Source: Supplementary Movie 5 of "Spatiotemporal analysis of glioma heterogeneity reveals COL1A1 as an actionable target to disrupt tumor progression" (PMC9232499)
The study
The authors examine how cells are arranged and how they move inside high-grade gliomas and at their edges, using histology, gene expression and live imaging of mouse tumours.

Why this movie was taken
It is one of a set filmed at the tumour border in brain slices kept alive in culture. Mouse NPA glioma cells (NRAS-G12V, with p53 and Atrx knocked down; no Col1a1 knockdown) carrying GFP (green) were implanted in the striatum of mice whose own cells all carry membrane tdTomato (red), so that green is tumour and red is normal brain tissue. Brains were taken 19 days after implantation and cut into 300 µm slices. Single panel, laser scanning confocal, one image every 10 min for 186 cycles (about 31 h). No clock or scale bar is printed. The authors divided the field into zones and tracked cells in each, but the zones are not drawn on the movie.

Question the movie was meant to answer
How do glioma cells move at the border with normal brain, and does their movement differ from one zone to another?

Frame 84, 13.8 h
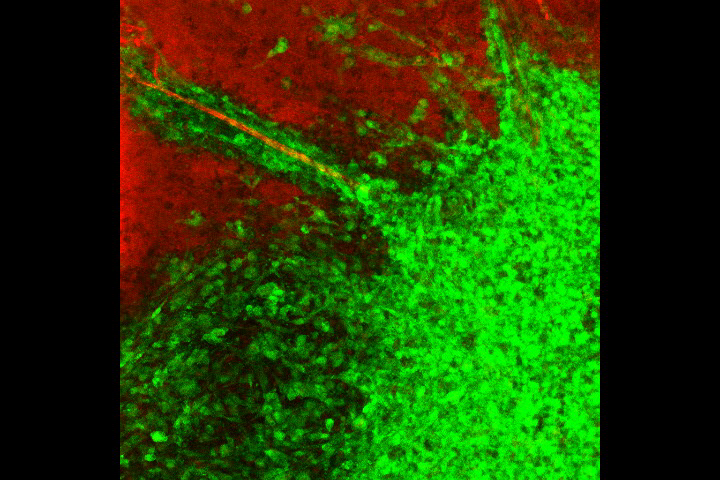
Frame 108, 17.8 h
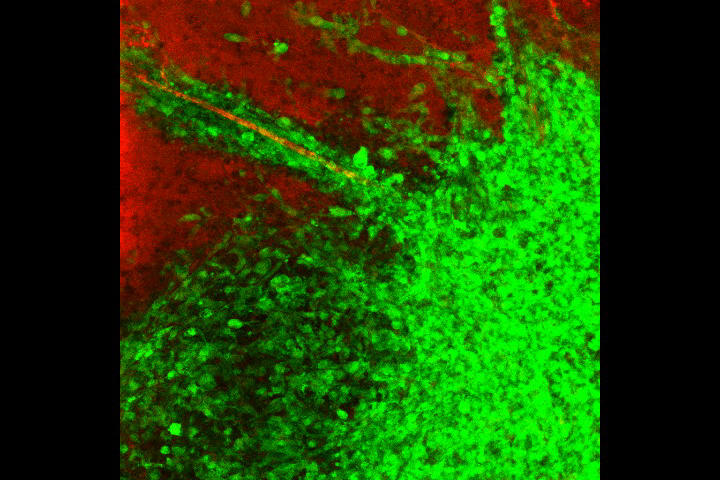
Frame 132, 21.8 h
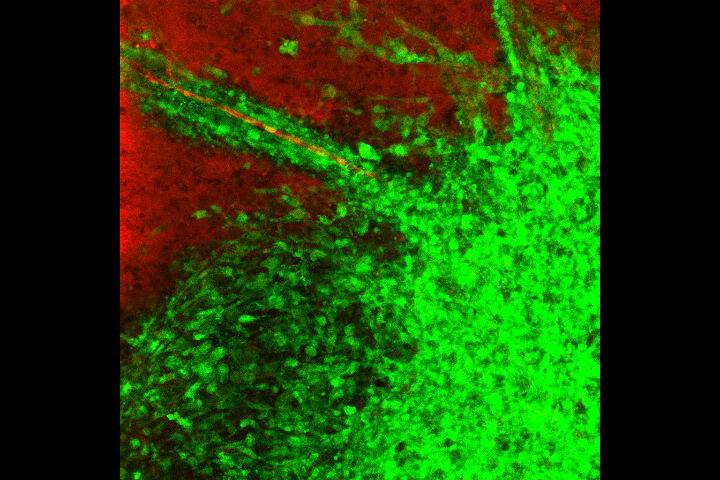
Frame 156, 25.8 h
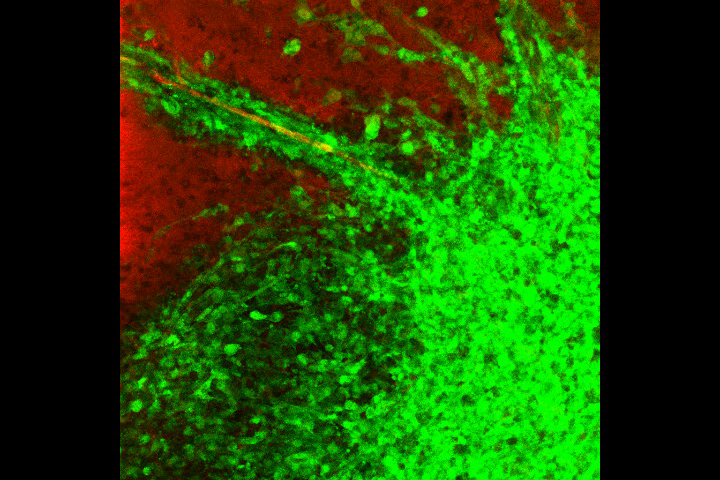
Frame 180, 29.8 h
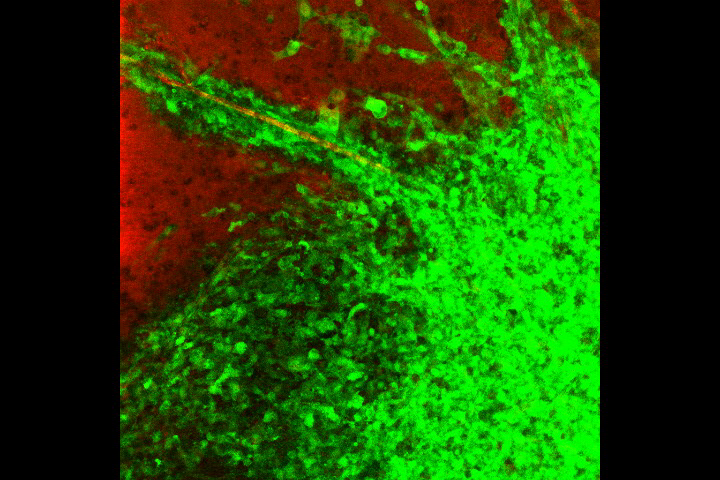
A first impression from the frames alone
One short stretch of vessel appears to release GFP-bright cells twice, about 13 h apart. Seen: at 13.2-14.8 h very GFP-bright material gathers over and beside the tube at its root. It becomes the large teardrop cell by 15.8 h, which then stays for hours and leaves toward brain after 21.8 h. Seen: at about 23.7-26.3 h GFP signal again overlaps the tdTomato tube strongly near the root. A bulge then grows from the same side of the sleeve at 27-29 h and reaches into brain by 29.8-30.8 h. Release of a second cell is not shown. Inference: this stretch may be a preferred exit gate, through a gap in the vessel's basement membrane or glial limit, a branch point or a local signal, rather than cells leaking anywhere along the sleeve. The first cell may also have opened the path for the second. Perivascular travel is well known in glioma; repeated exit at one fixed site is the part worth testing.

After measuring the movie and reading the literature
Two bright tumour cells, but no shared exit
Two bright tumour structures do appear beside a tumour-coated blood vessel about 13 hours apart, but neither is shown leaving the vessel through a common gate: the first came from the main tumour and passed across the vessel, and the second swelled up a few cell widths away and never detached.

What cannot be tested comes first. One optical plane, no stain of the vessel sheath and no confirmed second exit mean that a gap, a branch or a local signal is out of reach here. The count for the claim is 0 of 2: neither named event is a shown release through a common stretch of vessel.

Both bright structures exist. A teardrop cell stands on the notch side of the sleeve from about frame 91, parks there for about eight hours and moves into brain after about frame 136. Later a bright patch builds up on the same side and spreads into brain from about frame 168. Red inside the patch stays flat, so colour bleed-through is not the cause.

The first cell's history differs from the reader's. At frames 76-80 it is already a bright elongated cell below the tube, where tumour meets sleeve. It crosses the vessel line between frames 81 and 88 and rounds up on the far side. Tracking forward and backward with five settings gave the same path each time, with no rival peak as bright at the crossing. It was most simply a tumour cell passing over or under the tube. Why it crossed is unknown.

The places differ too. The slice slides and tilts. Following the vessel's own red texture, the two vessel points are 59.7 px apart at frame 86 and 45.7 px at about frame 154, a few cell widths. Random pairs on this sleeve would lie within 60 px about 40% of the time. The second bulge never detaches.

Some results go the other way. A weaker bulge at about frames 84-100 lay only 5-14 px from the second bulge in vessel coordinates, reached the sleeve edge and subsided. At the strictest threshold, five of five notch-side bright tracks lay in the half nearer the tumour. At the middle threshold, eight of fourteen listed did, and on the other side two of nine strict tracks. Cell density could explain this. These tracks are not confirmed exits, so clustering of exits remains untested.

Four other border movies have no comparable sleeve. In movies 7 and 8 lone cells join, leave and cross vessels.

The paper calls this sleeve Zone A, a two-way perivascular stream, and notes isolated invaders; its z-stack figure concerns Movie 6. Exits are not mapped in what I read. Perivascular glioma travel is well known; preferred exit sites are described for leukocytes. The claimed repeated release from one site is not there, and a fixed gate is unsupported though not formally excluded.

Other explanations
(a) Fixed exit gate in basement membrane or glial limit (about 5%). FOR: same side; the weaker bulge at frames 84-100 near the second bulge's site. AGAINST: the two named events are 46-60 px apart; 0 of 2 is a shown release through a common stretch; the weaker bulge subsided. With 15 notch-side tracks at the middle threshold over 270 px, a neighbour within about 9 px is the expected random spacing (by hand), so this coincidence is weak; at the strict threshold (5 tracks) the expected distance is about 27 px, so it is not negligible.
(b) First cell opened a path for the second (about 3%). AGAINST: the second bulge grows about 50 px away, not through the crossing point.
(c) Tissue deformation or z-motion bringing deeper bright cells into the plane (about 15% as main cause of event 2). FOR: single plane, tube red also brightens, last shape diffuse. AGAINST: brain red beyond the bulge hardly changes until frame 180.
(d) A broad preferred zone near the root (about 25%, overlapping the main explanation). FOR: 5 of 5 strict notch-side tracks are in the tumour-side half. AGAINST: 8 of the 14 listed at the middle threshold, and 2 of 9 strict tracks on the lower side, are in that half; higher cell density near the tumour would give the same.
Percentages are judgements.

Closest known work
Nearest opened: PMC9232499 (source; searched passages and figures): same movie, same sleeve, perivascular stream plus isolated invaders. Left as new: nothing established; exit position along a vessel is not mapped there, and here it shows no common exit.
PMC6375955 (opened, searched passages): intravital glioma border; perivascular leader cells move outward more often and faster, followers do not copy leaders' direction, which weakens path-opening. No fixed exit site in the passages returned.
PMC6818150 (opened, searched passages): U251 cells in mouse brain slices, routes and vessel mechanics; no exit site in the passages returned.
PMC11095212 (opened, searched passages): oncostream follow-up; nothing on vessel exits in the passages returned.
Search openings only: PMC7017006, PMC5602046, PMC7012982 (perivascular glioma invasion); PMC3448630, PMC8437435, PMC6456621 (preferred exit sites of leukocytes, the analogue of the proposed gate, in a different cell type).

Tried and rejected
Bleed-through: rejected, red in the bulge stays flat while green doubles. Spliced or repeated frames: none. Same site after drift removal: rejected for the two named events by two methods; straightened tracing is poor near the root (correlations down to about 0.35), so 2D patches (0.87 or better) were preferred. Drift as ridge error: three brain patches moved about 15-20 px the same way. Identity swap at the crossing: not seen with 5 settings. Clustering of bright tracks in side bands: on the notch side 21, 15 and 5 tracks at three thresholds, on the lower side 24, 20 and 9; the known cell and bulge were both found at every threshold checked in print, so the detector works, but the count depends on threshold and includes passing brain cells and cells inside the sleeve. These are bright tracks, not confirmed exits, so a proper exit-clustering test could not be made. An automatic front distance jumped to 51 px at frame 174 because of a neighbouring cell and was not used. Micrometres not used: no scale bar or stated field size for this movie.

